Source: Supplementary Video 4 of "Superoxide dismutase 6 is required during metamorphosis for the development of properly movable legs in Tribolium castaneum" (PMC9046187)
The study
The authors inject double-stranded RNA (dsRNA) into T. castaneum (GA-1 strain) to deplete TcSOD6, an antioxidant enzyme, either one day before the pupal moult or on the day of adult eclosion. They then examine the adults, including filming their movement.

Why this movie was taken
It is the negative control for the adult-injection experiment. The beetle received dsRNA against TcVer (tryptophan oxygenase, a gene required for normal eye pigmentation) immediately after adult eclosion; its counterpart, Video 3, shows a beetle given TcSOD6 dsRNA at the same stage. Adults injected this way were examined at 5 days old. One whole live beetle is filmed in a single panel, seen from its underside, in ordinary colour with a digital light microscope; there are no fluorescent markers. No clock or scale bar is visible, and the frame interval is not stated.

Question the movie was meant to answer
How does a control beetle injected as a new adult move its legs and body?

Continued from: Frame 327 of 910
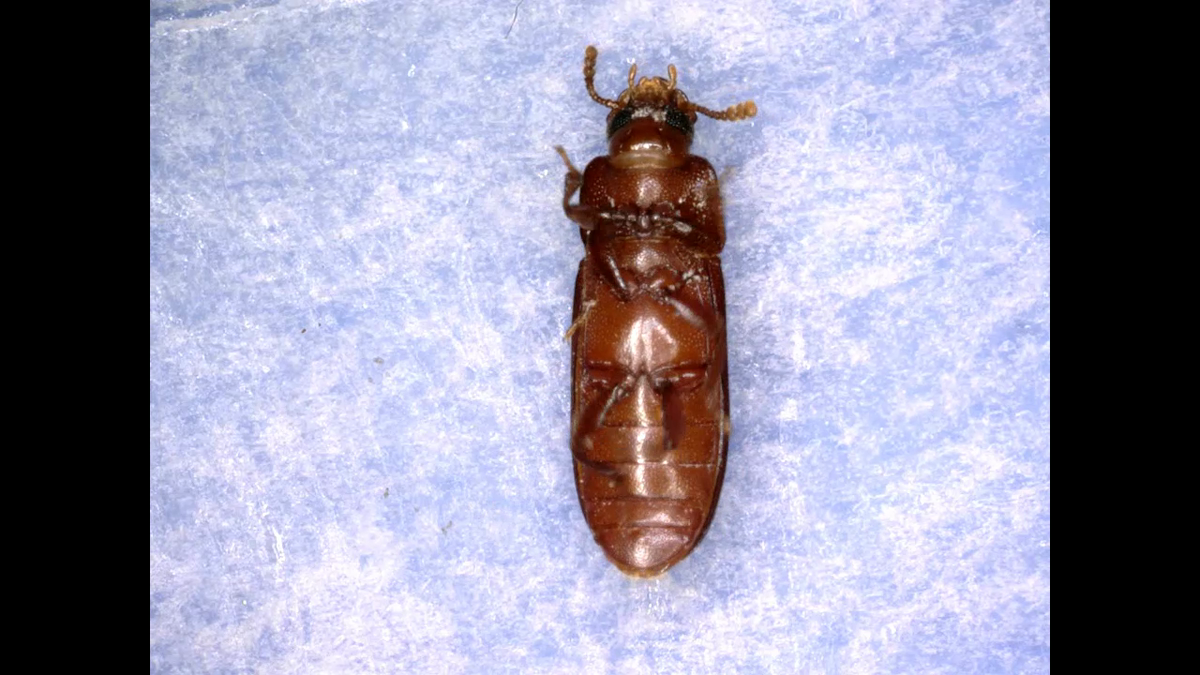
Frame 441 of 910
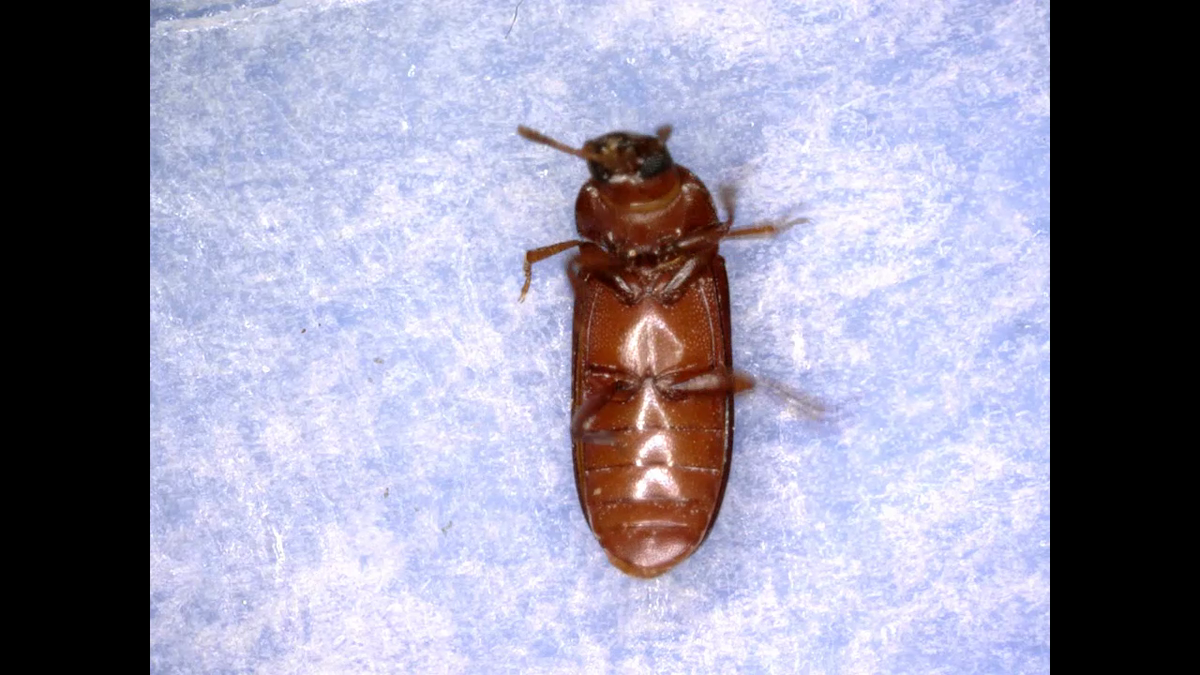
The beetle runs a full tuck-and-stretch and then returns to wide leg searching, so the close-held legs at frame 327 were a passing posture rather than declining drive. From 351 the head pitches ventrally, and by 353–361 the prothorax has flexed with it, foreshortening the whole forebody. It then reverses within about four frames: at 365 the prothorax is extended and bent toward the beetle's left, opening the right notch, and it straightens by about 377. Flexors at the trunk joint probably dominate first, then extensors. At 346, just before, a foreleg overlaps the mouthparts, perhaps in brief grooming.

By 384 most legs are spread, and their pairings keep changing: the left hind leg is extended with the right folded at 403, then both reach out at 422. The right hind leg extends about every 12 frames throughout, so thoracic circuits seem to keep each leg cycling without foothold or fixed partnership.

The abdominal tip telescopes out by 384, furthest near 391, and its projection has largely drawn back by 413, supporting reversible telescoping. From 425 the head pitches again, and by 441 the prothorax has joined it in a second ventral flexion: neck muscles seem to lead and the trunk follows. The elytra stay shut and no roll follows.

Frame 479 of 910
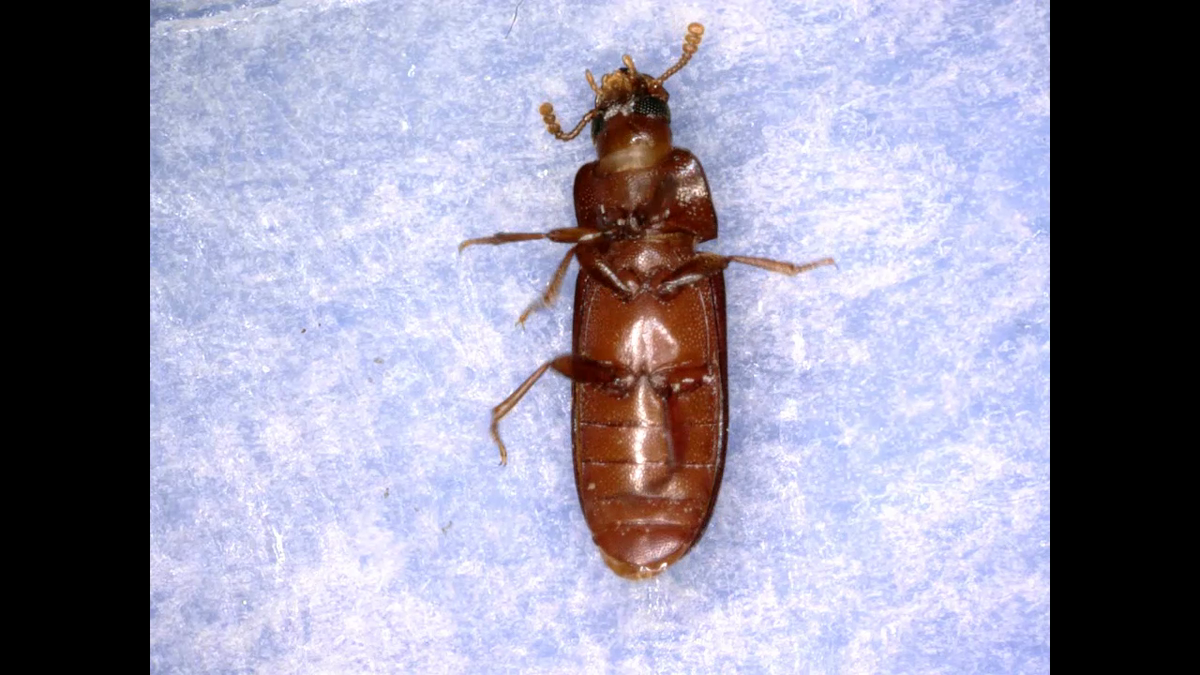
The beetle completes another tuck-and-stretch. It holds the ventral flexion through frame 454 while bending its prothorax toward its right, then releases it by 460. The forebody extends within those six frames, bringing the head flat with its mouthparts spread and opening pale membrane ahead of the mesothorax. Extensors at the trunk joint have probably taken over from flexors. The stretch lasts through 479, when the neck is also extended and the prothorax is twisted enough to expose its left margin. The abdominal tip shows again, perhaps because pressure or muscle pull shifts with the stretch, but the elytra stay shut and no roll follows.

The hind legs overlap rather than oppose each other. Each completes a cycle in about 10–12 frames, and both are out together once per cycle (459–461, 471); the left stays out on its own at 453–457 and 463–467, and the right at 447–449 and 479. The right leg's reach is brief and the left one's long, so they fall in step only in passing. The left foreleg crosses to the mouthparts at 466, and the left middle and hind tarsi meet, which could be brief grooming or chance overlap.

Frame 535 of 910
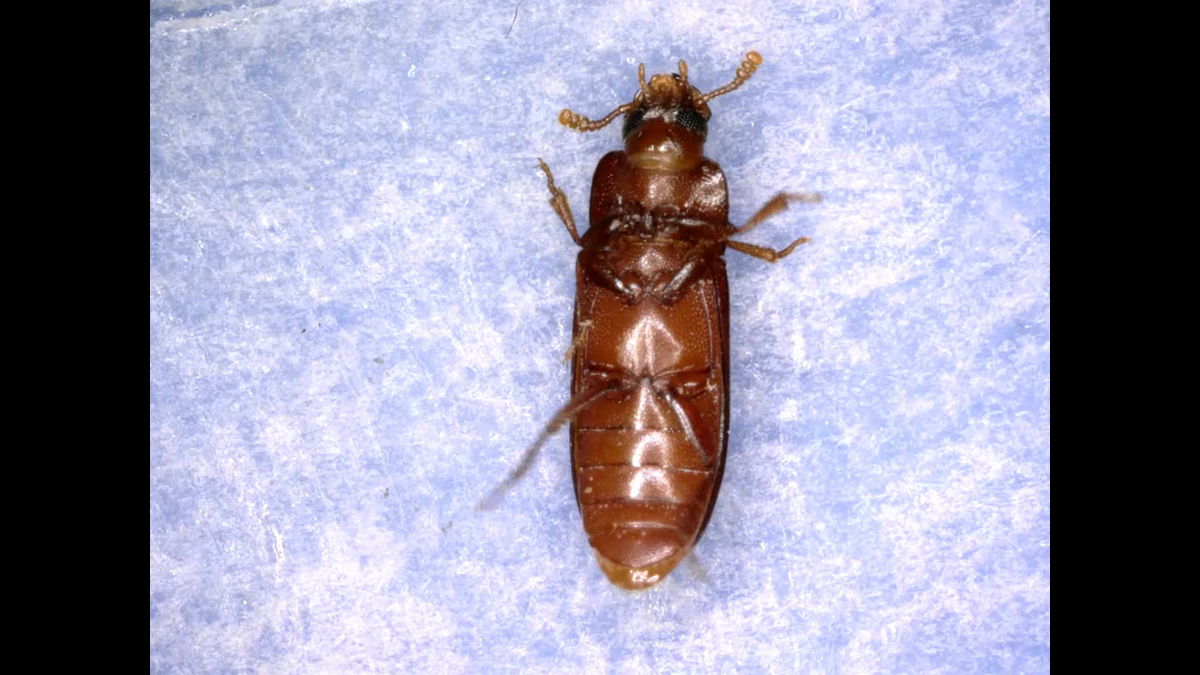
The beetle turns its stretch into a sideways bend, then straightens without gaining purchase. By frame 498 the prothorax has swung sharply toward its right, carrying the head with it and opening the left notch. Muscles on the right of the trunk joint probably shorten, and the opposing side then brings the forebody back near the midline by 507. By 535 the twist has gone and the exposed membrane is nearly covered. The elytra stay shut and no roll follows.

The hind legs first keep their brief coincidences, both out at 481, 489–491, 503 and 513 and both folded at 498, with the left alone out at 483–487, 505 and 517. From about 520 the left works close over the abdomen and only the right keeps reaching out (521, 533–535), so one leg can narrow its stroke without stopping its partner. The right foreleg stays raised beside the head from 507, while the left works over the prothorax before reaching out.

The abdominal tip is covered at 488–507, then emerges and is widely exposed at 521–535, when the forebody is no longer stretched. This weakens the earlier idea that its exposure follows the stretch; abdominal muscles probably move it independently.

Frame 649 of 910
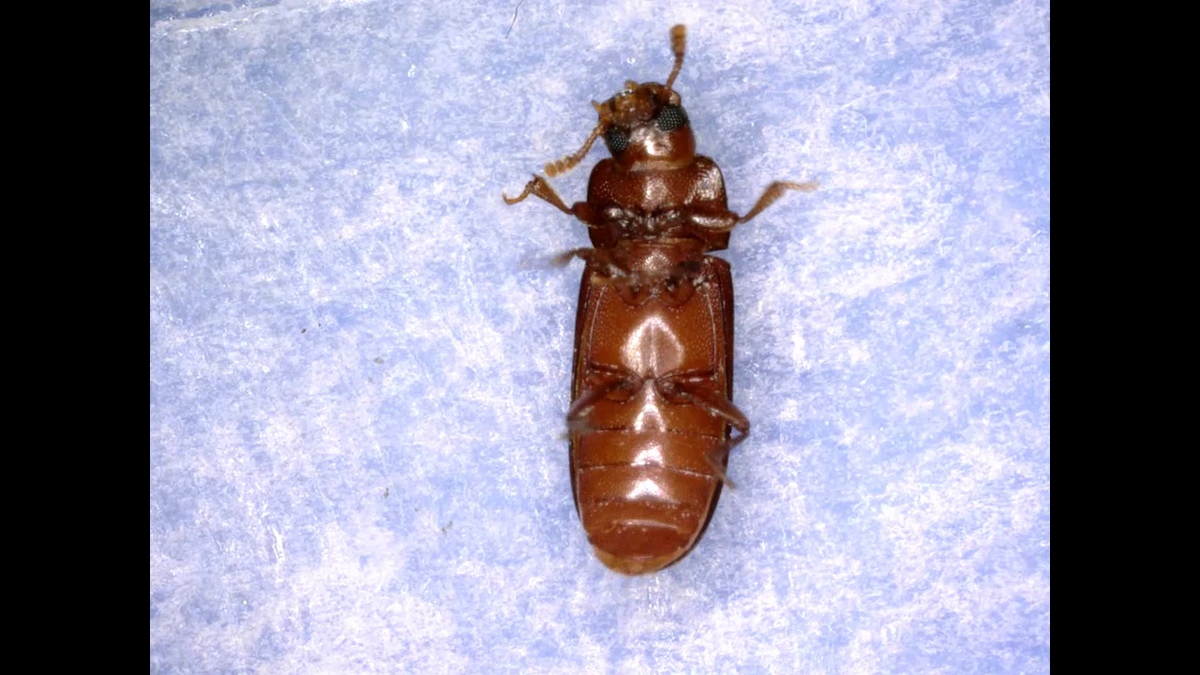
The beetle makes a second combined movement of elytra and abdomen, again without rolling. At frame 592 its forebody is straight, the middle legs reach out on both sides and the elytra are shut. From 603 the abdomen shifts toward its right, uncovering the underside of the left elytron, and by 609–615 its rear has curled ventrally and blurred as it lifts, while the elytral tips part slightly. By 623 the abdomen is flat and the elytra closed. Abdominal flexors and elytral muscles probably work together again, and the recurrence favours a coordinated righting program over a chance pairing. This bout is weaker, though: the rear of the body widens by only about 15%, against about 45% in the first.

The abdominal tip also telescopes out and back without the elytra: it reaches its furthest so far near 575, withdraws by 593, and emerges again briefly near 601 and 626. The curl thus falls between two such extensions.

The right hind leg keeps reaching fully out, mostly every 10–12 frames, while the left stays close over the abdomen with only a few reaches, so the two sides now differ in stroke size. The right foreleg is held out, tarsus curled, from 592 onward while the left keeps sweeping, so the forelegs are driven separately. By 649 the head turns sharply right, carrying the antennae, while the prothorax bends only slightly: neck muscles probably lead this turn.

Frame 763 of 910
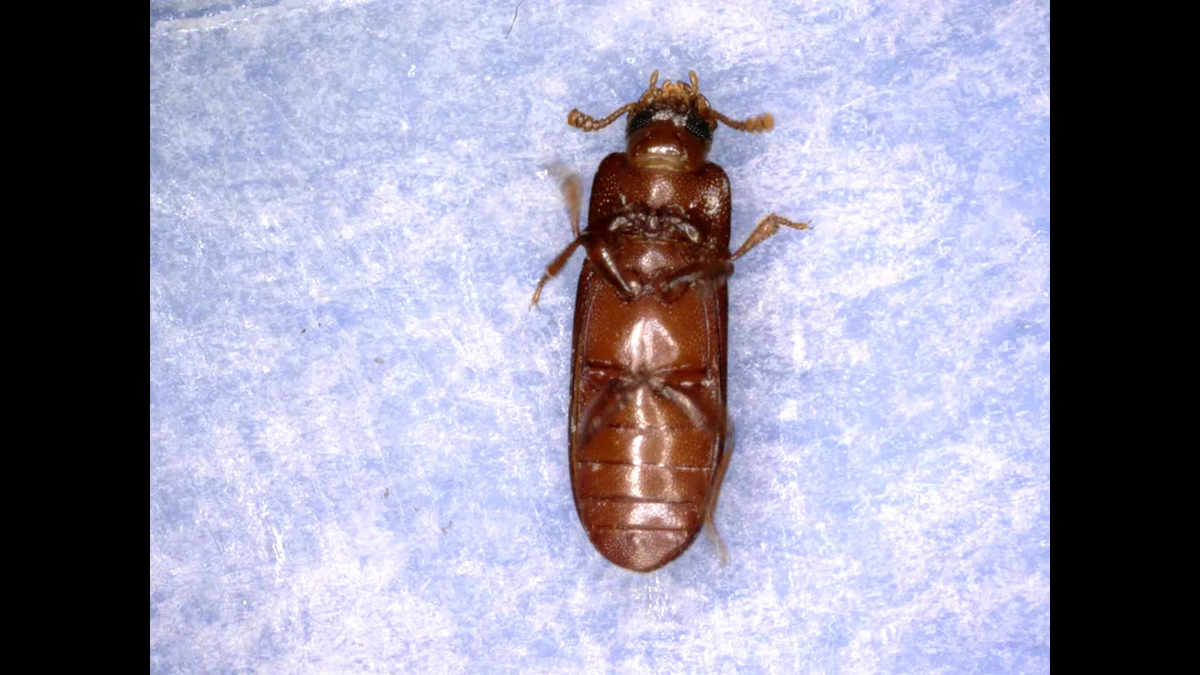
The beetle's head turn spreads into its trunk, followed by another tuck and stretch and then a spell of leg searching with a straight forebody. By frame 668 the prothorax has bent toward its right after the head and opened the left notch, supporting the idea that neck muscles led. The head is also foreshortened there, but by 687 extensors have probably taken over, because the forebody is stretched, with pale membrane showing at the trunk joint. The forebody stays bent right at 706, then is straight from 725 to 763, as in the 270–327 lull. The elytra stay shut and no roll follows. The abdominal tip slides well out near 659, as the head turn spreads, and out again near 743, while the forebody is straight, so it is not tied to one posture.

The left hind leg reaches out at 687–697 but otherwise works close over the abdomen, while the right keeps extending roughly every 10 frames (705–709, 717, 727, 735, 753). The left foreleg is held out almost still from about 733 to 761 while the right foreleg sweeps and the right middle leg reaches out (733) and folds along the flank (737–739), so thoracic circuits can hold one leg while driving others. This continued drive makes the straight forebody look like a pause in trunk effort, rather than exhaustion.

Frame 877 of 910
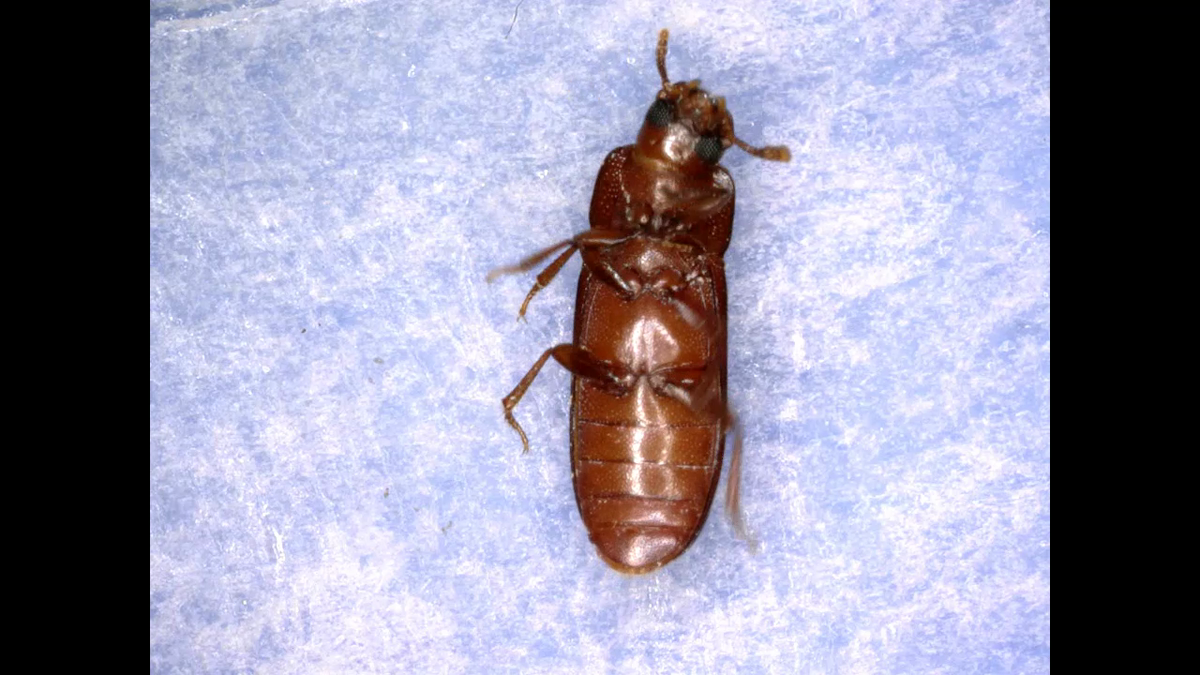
The beetle resumes trunk effort, supporting the view that the straight forebody at 763 was a pause. By frame 782 the trunk joint extends, opening a gap ahead of the mesothorax, and by 801 it has closed again; the abdominal tip slides far out over the same frames, furthest near 788, and withdraws by 811. At 839 the left foreleg crosses the side of the head and the right one overlaps the antenna, perhaps grooming, though chance contact is possible.

By 858 the head turns right and the prothorax bends the same way, opening the left notch. The beetle then tucks: at 871–873 head and prothorax are flexed ventrally and foreshortened, and by 877 they have come out of the tuck pointing left, with that notch closed. Neck and trunk muscles on opposite sides probably took turns within 19 frames, with flexors dominating in between, so the sideways reversal runs through a tuck-and-stretch as at 353–365.

The right hind leg reaches out at 801, 839 and 877 and folds at 820. Its left partner, mostly close to the abdomen before, reaches out again at 833, 841, 857, 865 and 877, so its narrow stroke was temporary and pairing stays optional. The right fore- and middle legs end outstretched together. The elytra stay shut and no roll follows, but vigorous bending this late still shows no lasting motor decline in this control.

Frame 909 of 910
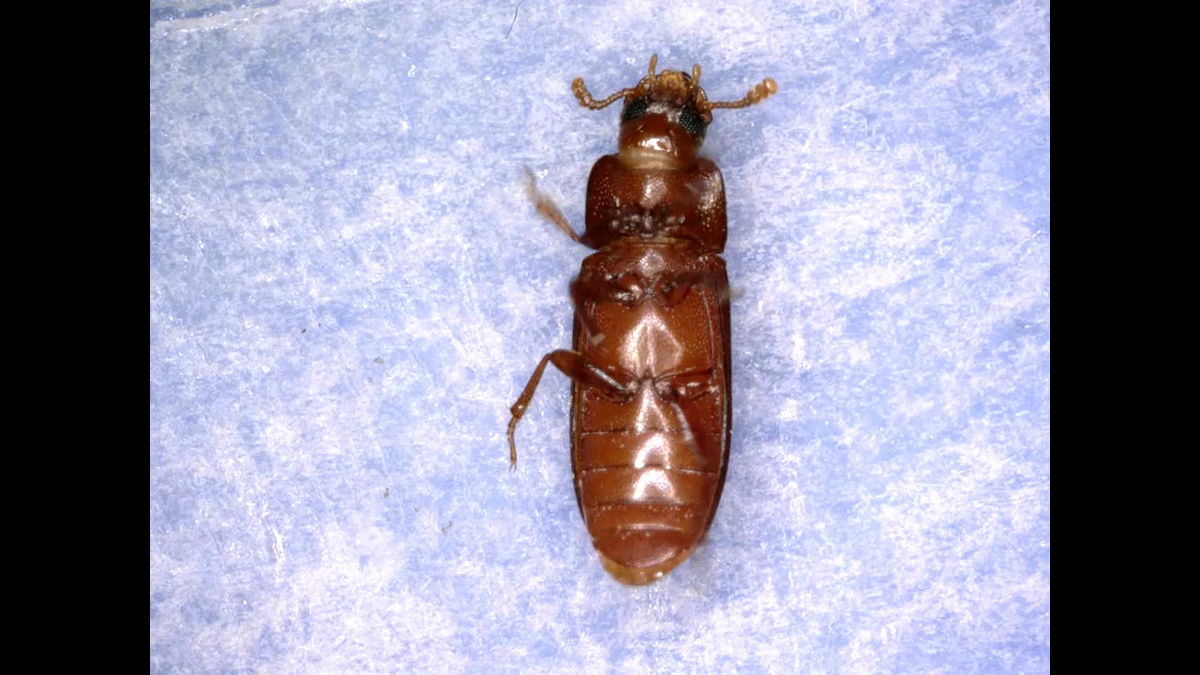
The beetle straightens its forebody and ends the movie still searching with its legs, still on its back. Its trunk joint is stretched at 881–883, with the notch open on the right and the head still toward the left. By frame 888 the head has swung to the midline and the pale neck membrane is exposed, probably because neck and trunk muscles on the two sides have balanced their pull. The abdominal tip, covered since 881, emerges by 899–901, before the head tips left again and the trunk joint begins to extend at 904; all three persist at 909. The elytra stay shut.

The right foreleg alternates between forward reaches (888, 898, 909) and swept-back or folded postures. The right hind leg is out at 885–887, 895–897 and 907–909 and folded between, keeping its cycle of about 10–12 frames, while the left mostly works over the abdomen, its tarsus passing the tip at 887 and 895. At 909 the right fore- and hind legs reach out while the middle leg folds, as in an insect tripod, but the middle leg is also out at 898, so coupling stays loose.

This control thus keeps strong leg and trunk drive to the end. Failure to right itself is therefore not, by itself, evidence of motor impairment; the difference from SOD6 depletion has to come from comparing movement directly.

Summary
An overturned beetle moves by muscles pulling on stiff, jointed cuticle. In insects generally, thoracic motor circuits set leg rhythms, and load and joint sensors tune them. Lacking useful purchase, this beetle searched with all six legs from frame 1 to 909. Its right hind leg extended about every 10–12 frames throughout. The left one followed no fixed phase to it, and from about 520 to 820 worked mostly close over the abdomen.

The trunk joint behind the prothorax added repeated bouts of flexing, stretching and side-bending (such as 17–131, 351–377, 441–498 and 858–883). Between them came spells with a nearly straight forebody (about 270–327 and 725–763), while the legs kept moving.

Twice the beetle opened its elytra and curled its abdomen ventrally: strongly at 132–163, and weakly at about 603–621. The hindwings stayed folded, so these were probably righting pushes rather than flight attempts. Neither produced a roll. The terminal abdomen also slid out and back more than fifteen times, typically about every 40 frames. Overall movement fell by roughly a fifth between about 550 and 850 and then recovered, so there was a lull but no lasting decline.

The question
The control beetle moves all six legs vigorously and largely independently, bends its neck and trunk in several directions, and can recruit elytra and abdomen. Leg searching shows at 1–31, 204–213 and 888–909; trunk bending at 63, 353–365, 441–498 and 858–877; the elytral-abdominal pushes at 135–159 and 603–621.

The movie answers clearly for this individual, seen on its back. It answers only partly for control beetles in general: one animal is shown, walking is not tested, and without a frame interval the stroke rates cannot be put in seconds. The SOD6-depleted beetle of Video 3 also lies on its back, moves all six legs, bends its trunk and briefly parts its elytra, so none of these alone separates the two. It does hold its legs nearly still around 253–303, which this control never does, but one beetle of each kind cannot show that SOD6 loss caused it.

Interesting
1. The beetle twice combined elytral opening with abdominal curling. This could be a coordinated righting program: overturned cockroaches push with their wings while flailing their legs, seldom succeed at once, and occasionally flex the abdomen [PMC8315797]. Confidence is moderate for the pairing, lower for its purpose. Gluing the elytra shut, or offering rougher ground, and scoring righting success would test it.

2. The hind legs switched among alternation, joint extension and joint folding (177–213, 443–513), and were out together about as often as two independent legs would be. Losing ground contact may loosen coupling between leg circuits. Confidence is moderate, from one animal. High-speed tracking of phase on the back, then with a small object to grip, would test it.

3. The terminal abdomen slid out and back repeatedly, furthest near 391, 575, 659 and 788, in stretched, bent and straight postures alike. Abdominal muscles or hemolymph pressure may drive it independently, perhaps for pushing, ventilation or defence, since one pair of the stink glands lies in the posterior abdomen [PMC3708791]. Confidence is high for repeated exposure, low for function. Respirometry with video would test ventilation, and chemical sampling would test secretion.

